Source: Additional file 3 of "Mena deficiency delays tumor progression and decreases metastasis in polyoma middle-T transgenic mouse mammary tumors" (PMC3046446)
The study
The authors cross mice lacking one or both copies of the gene for Mena, an actin-regulatory protein, with MMTV-PyMT mice, which develop mammary tumors spontaneously. They compare wild-type, heterozygous and null animals for tumor progression, cell invasion and motility, metastasis and mammary gland development.

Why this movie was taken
It is the heterozygous example in a set of three movies, one per Mena genotype, of the primary mammary tumor in a living, anaesthetised mouse, imaged by multiphoton microscopy. White = CFP-expressing tumor cells; green = GFP-expressing macrophages (Csf1r-eGFP); black = tumor stroma and vasculature, which are unlabelled. Single panel, 15 frames over 30 min; the methods give about 2 min per image volume, so probably about 2 min per frame. The caption says 60×, the methods a 20× objective. No scale bar or clock in the frames; whether each frame is one plane or a projection is not stated. In the paper's scoring, a movement event is a translocation of at least one cell diameter.

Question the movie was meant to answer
Do tumor cells in a Mena heterozygous primary tumor move during the recording, and if so, which ones and where?

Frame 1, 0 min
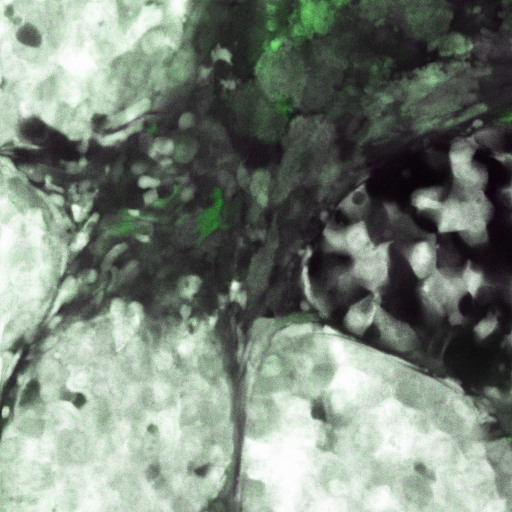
The tumor grows as nests of packed carcinoma cells divided by stroma, and the question is whether any of these cells are travelling. In PyMT tumors, other work shows that invasive cells leave such nests partly through a paracrine loop: macrophages supply EGF, tumor cells supply CSF-1, and each draws the other along. Mena sits downstream, binding actin filament barbed ends and delaying their capping so that protrusions extend; this heterozygous animal has one gene copy, which may or may not limit that step.

At the start, CFP-expressing cells fill several smooth-edged nests, separated by thin dark septa that probably contain matrix and vessels. The nest in the close-up is different: angular CFP-positive cells are interspersed with dark areas, which could be cells not expressing CFP, lumen or necrotic space. A thin, curved CFP-positive cell lines its margin. In the wider stroma between nests, small rounded and elongated CFP-positive cells lie singly or in clusters, near a few irregular, brightly GFP-positive cells that fit macrophages. The fainter, diffuse GFP-channel signal in the upper stroma is less certain and may include autofluorescence.

The isolated stromal cells and those at nest borders are the likeliest movers, but shape alone cannot show motility.

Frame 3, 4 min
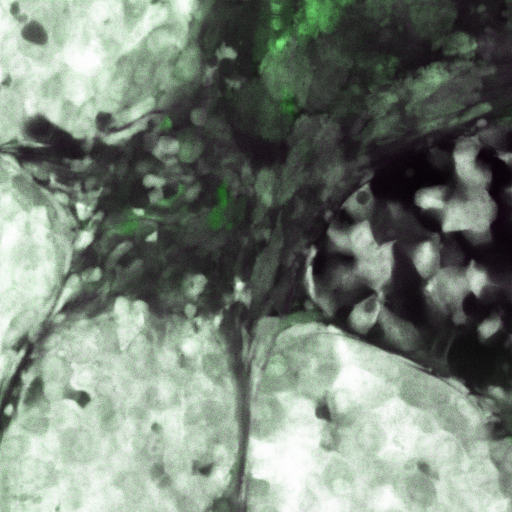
Over these 4 min the macrophages are the active cells, while the carcinoma nests hold still. The brightly GFP-positive macrophage in the central stroma draws in its broad, ragged side and becomes narrower and more compact, with a small rounded lobe beside its base by 2 min. This probably reflects actin-driven protrusion and retraction as it probes the matrix, although a slight focus change could also alter its outline. A smaller GFP-positive body by the upper nest shifts along the nest border, beyond the drift of the whole tissue.

Among the tumor cells, one rounded CFP-positive cell near that body shifts slightly in the same direction, by less than its own diameter, so it does not count as a movement event. The packed nests and the angular cells in the sparse nest keep their neighbours and shapes; their apparent displacement is shared tissue drift. Proximity alone does not show paracrine signalling, and this interval is too short to judge the effect of reduced Mena dosage.

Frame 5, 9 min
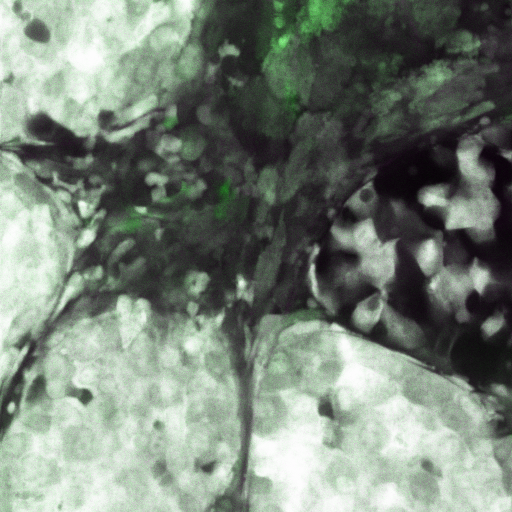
Motility stays confined to the stroma between nests, where macrophages keep remodelling and small CFP-positive cells shift or appear. At the border of the upper nest, a bright CFP-positive body appears by 6 min against the nest-facing side of the small GFP-positive macrophage and is still there at 9 min. It is probably a tumor cell or cell process coming up from another depth beside the macrophage, since it becomes bright within one 2-min step. The central macrophage stretches and pinches at its middle by 6 min, then by 9 min is shorter and jagged at its upper end, with a fainter base. It probably pulls its body upward, but its base may simply be leaving the focal plane.

Elsewhere in the stroma, a bright, wedge-shaped CFP-positive body shrinks and dims stepwise while neighbouring structures stay sharp, which suggests local retraction or movement in depth, though it could be a cell process or debris. The rounded CFP-positive cell below the upper nest edges farther and flattens on one side; since the start it has gone a little less than its own diameter beyond tissue drift, so it is close to, but not clearly, a movement event.

The sparse nest's angular cells keep their contacts and shapes, moving only with the tissue, which argues against active migration there so far.

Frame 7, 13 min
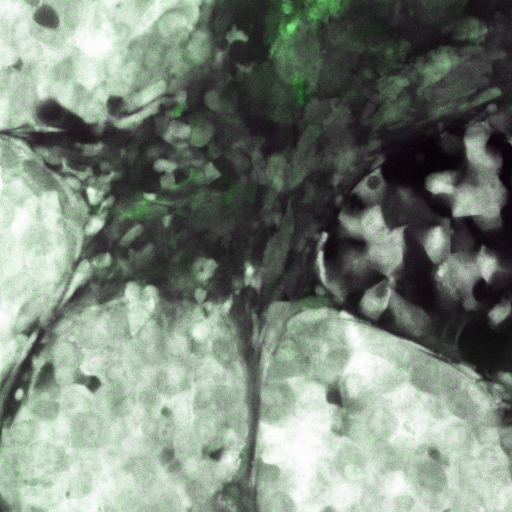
The liveliest site is still the central stroma, where the macrophage fades from its spot as a neighbouring CFP-positive cell changes shape. A dark gap already separated these two cells; between 9 and 11 min the macrophage's bright body thins to a faint rim on the far side of this gap, which now looks like a rounded space reaching into the macrophage's former place. By 13 min only a weak GFP-positive remnant remains below it. The macrophage has probably crawled or retracted out of the imaged depth, leaving fluid, matrix or an unlabelled cell in view. Surrounding cells stay sharp, which argues against general defocus, although the whole tissue also shifts more in these minutes than before, so a small change in depth is possible.

The small CFP-positive cell bordering this space, already bulging toward it at 9 min, becomes angular by 11 min, with a point facing the space, and holds that shape at 13 min. This probably reflects actin-driven protrusion, though tilting into the plane is possible. The timing suggests local remodelling, not proven signalling. Within this interval its advance beyond tissue drift is under one cell diameter.

Cells in the packed and sparse nests keep their neighbours and shift only with the tissue.

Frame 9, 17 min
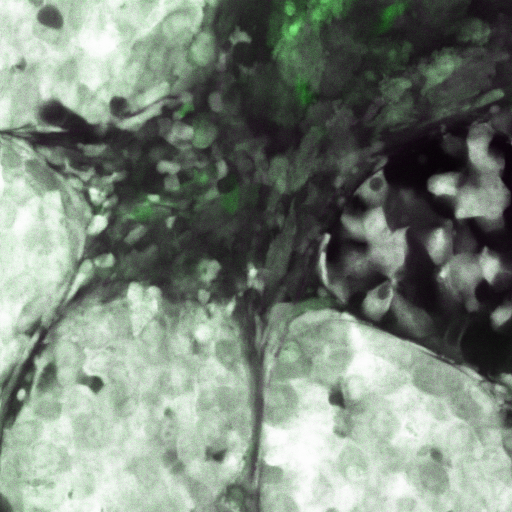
A tumor cell is now travelling in the central stroma while macrophages brighten around it. The small angular CFP-positive cell keeps its point until 15 min, then by 17 min becomes a narrow, upright body along the upper edge of the dark space. It probably retracts its protrusion and squeezes along this edge, although rotation or movement in depth could look alike. This step alone is under one diameter, but added to its earlier steps the cell now lies about one and a third of its own diameters from its starting place, beyond local tissue drift. If it is the same cell throughout, that meets the size of a movement event. A second CFP-positive body appears by 17 min along the lower edge of the space; it could be another tumor cell or a second lobe of the first.

Beneath the shrinking dark space, the weak GFP-positive remnant brightens by 15 min and forms a broader wedge by 17 min. With neighbouring structures still sharp, this fits a macrophage moving or extending through depth; it may be the one that faded earlier or another. In the upper stroma, an elongated GFP-positive body goes from barely visible at 15 min to bright at 17 min, probably another macrophage entering the plane rather than switching on its reporter so quickly.

The nests' cells keep their neighbours, showing no collective migration.

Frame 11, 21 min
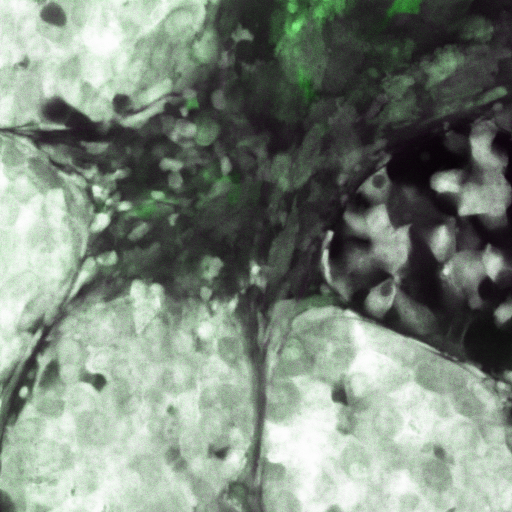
Cells are closing in on the rounded dark space of the central stroma, and a tumor cell comes into view elsewhere. The space has been narrowing since about 15 min; by 19 min it is clearly smaller, and by 21 min only a small remnant is left. The CFP-positive body along its lower edge lengthens and its tip advances into the space, with GFP signal along that tip, while the GFP-positive wedge dims at 21 min. A tumor cell and a macrophage process have probably spread together into a gap of fluid, loose matrix or an unlabelled cell, though movement in depth could do the same. This gradual filling argues against a fixed vessel.

In the stroma beside the left nest, a bright, compact CFP-positive body appears by 21 min next to a GFP-positive patch, where none was visible at 19 min. It most likely enters from another depth, so its path is unknown.

In the upper stroma, the recently appeared GFP-positive macrophage broadens, and its bulk advances away from the central stroma, farther than tissue drift, which supports active spreading or crawling. The narrow CFP-positive cell beside the closing gap stays upright and shifts little beyond the tissue. In both packed and sparse nests, carcinoma cells keep their contacts.

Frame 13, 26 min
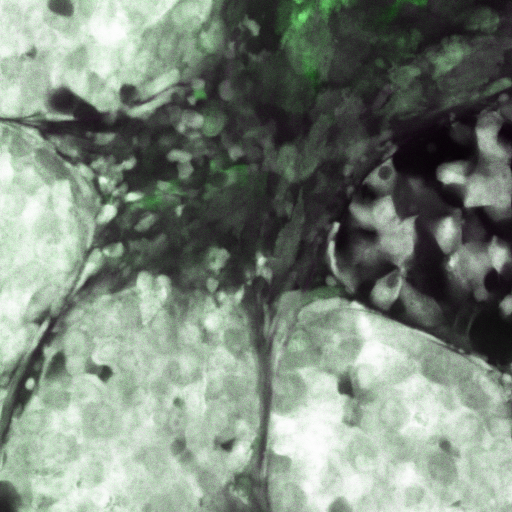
In the central stroma, tumor cells and a macrophage now occupy the place of the dark space, while the carcinoma cells of the nests stay put. By 24 min the space is reduced to a thin dark slit. The CFP-positive body that had pushed in from below becomes shorter, and the patchy GFP signal gathers into a narrow band along its upper edge that persists at 26 min, the wedge below having nearly gone. A macrophage is probably stretched along the tumor cell or the matrix there, though a slight change in depth could reveal a different part of it.

The upright CFP-positive cell beside this site becomes shorter and rounder by 24 min and edges a little farther the same way as before. It probably rounds up or tilts, and this adds to its earlier net displacement.

Near the left nest, the bright CFP-positive body that had recently come into view lengthens by about a quarter, its rear staying in place while its front extends toward the GFP-positive patch. That fits a tumor cell protruding alongside a macrophage, or more of the cell entering the plane. The upper stromal macrophage largely leaves the field, but shared drift explains much of that, so it is weak evidence for further crawling. Cells in the packed nests and the sparse nest keep their contacts and relative positions.

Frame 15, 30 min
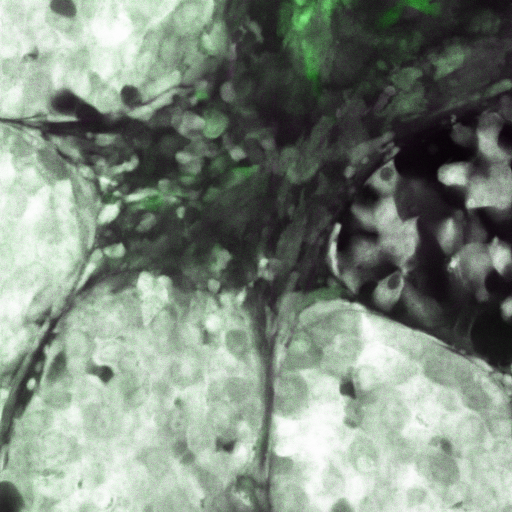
A tumor cell is stretching through the stroma beside a macrophage, while the carcinoma nests stay put through the end of the recording. The bright CFP-positive body near the left nest lengthens from 26 to 30 min to nearly twice its length; its rear end barely moves while its front advances about one cell diameter along the GFP-positive patch. This looks like protrusion rather than translocation of the whole cell. A slight depth shift could contribute: an oval cell in the sparse nest narrows and dims, and some GFP-positive structures brighten too.

The narrow GFP-positive band in the central stroma is little changed at 28 min, then by 30 min brightens into a pointed wedge, probably a macrophage extending. The upper macrophage shows more of itself as two arms spreading from the field's edge. The tissue hardly drifts in these minutes, so this is spreading or movement in depth, not shared displacement.

The small CFP-positive cell above the central band ends nearly two of its own diameters from where it began, beyond local drift, the clearest candidate for a tumor-cell movement event in this field. Packed and sparse nests keep their cell arrangements. Tumor-cell motility here is therefore sparse and stromal, and this movie alone cannot attribute that to reduced Mena dosage.

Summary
The tumor combines stable carcinoma nests with a changeable stroma. In other work, macrophage EGF and tumor-cell CSF-1 support tumor-cell motility [PMC5894135], and Mena opposes capping of actin barbed ends in protrusions [PMC5099927]; none of these signals was measured here. Throughout 0–30 min, cells in the packed nests and the sparse nest kept their neighbours while the tissue drifted together. The central macrophage narrowed by 4 min, shortened by 9 min and faded by 11–13 min, so that the dark gap beside it widened into its place. GFP-positive material returned below the gap by 17 min. The gap narrowed from about 15 min and was reduced to a slit by 24 min, filled by a CFP-positive body with a GFP-positive band along it. Whether this was one macrophage or several is uncertain. Another macrophage appeared in the upper stroma by 17 min and spread, and a small one moved along the upper nest border throughout. A small CFP-positive cell beside the gap became angular by 11 min, upright by 17 min and rounder by 24 min as it advanced. Near the left nest, a bright CFP-positive body appeared at 21 min and stretched to about twice its length by 30 min. Movement through depth could explain part of these changes.

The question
Yes, but few do, and they lie in the stroma near macrophages. There is no collective migration and no clear movement of a cell within a nest: the 0, 17 and 30 min frames preserve the nest arrangements. The small CFP-positive cell beside the central macrophage makes steps of less than a diameter in each interval, but they add up to about one and a third diameters by 17 min and nearly two by 30 min beyond local drift. I count it as one probable event, if it is the same cell throughout; its abrupt change of shape between 15 and 17 min is the weak point. The rounded cell below the upper nest moves a little less than one diameter, mostly in the first 6 min, and is borderline. The CFP-positive body near the left nest extends its front by about a diameter while its rear stays, which is protrusion, not a scored translocation. One heterozygous field cannot show what Mena dosage does.

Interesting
1. The dark space was there at the start as a gap between the small CFP-positive cell and the macrophage, reached into the macrophage's place by 11 min and nearly vanished by 24 min. It could be fluid, loose matrix or an unlabelled cell. I am confident it was filled by labelled cells, but not of its identity. Labelling plasma and leukocytes, with full depth stacks, would distinguish these.

2. The sparse nest held its angular CFP-positive cells in a stable arrangement despite large dark areas. Unlabelled tumor cells, lumen or necrosis could fill those areas. The stability is clear; the cause is not. Nuclear and death dyes, then histology of the same field, would test it.

3. Of two elongated CFP-positive bodies in the stroma at 0 and 9 min, one shortened to an oval by 17 min and the other faded to a faint patch. They could be cells retracting or leaving the plane. I am moderately sure of the change and unsure of active retraction. Depth-resolved tracking with membrane and actin reporters would test this.

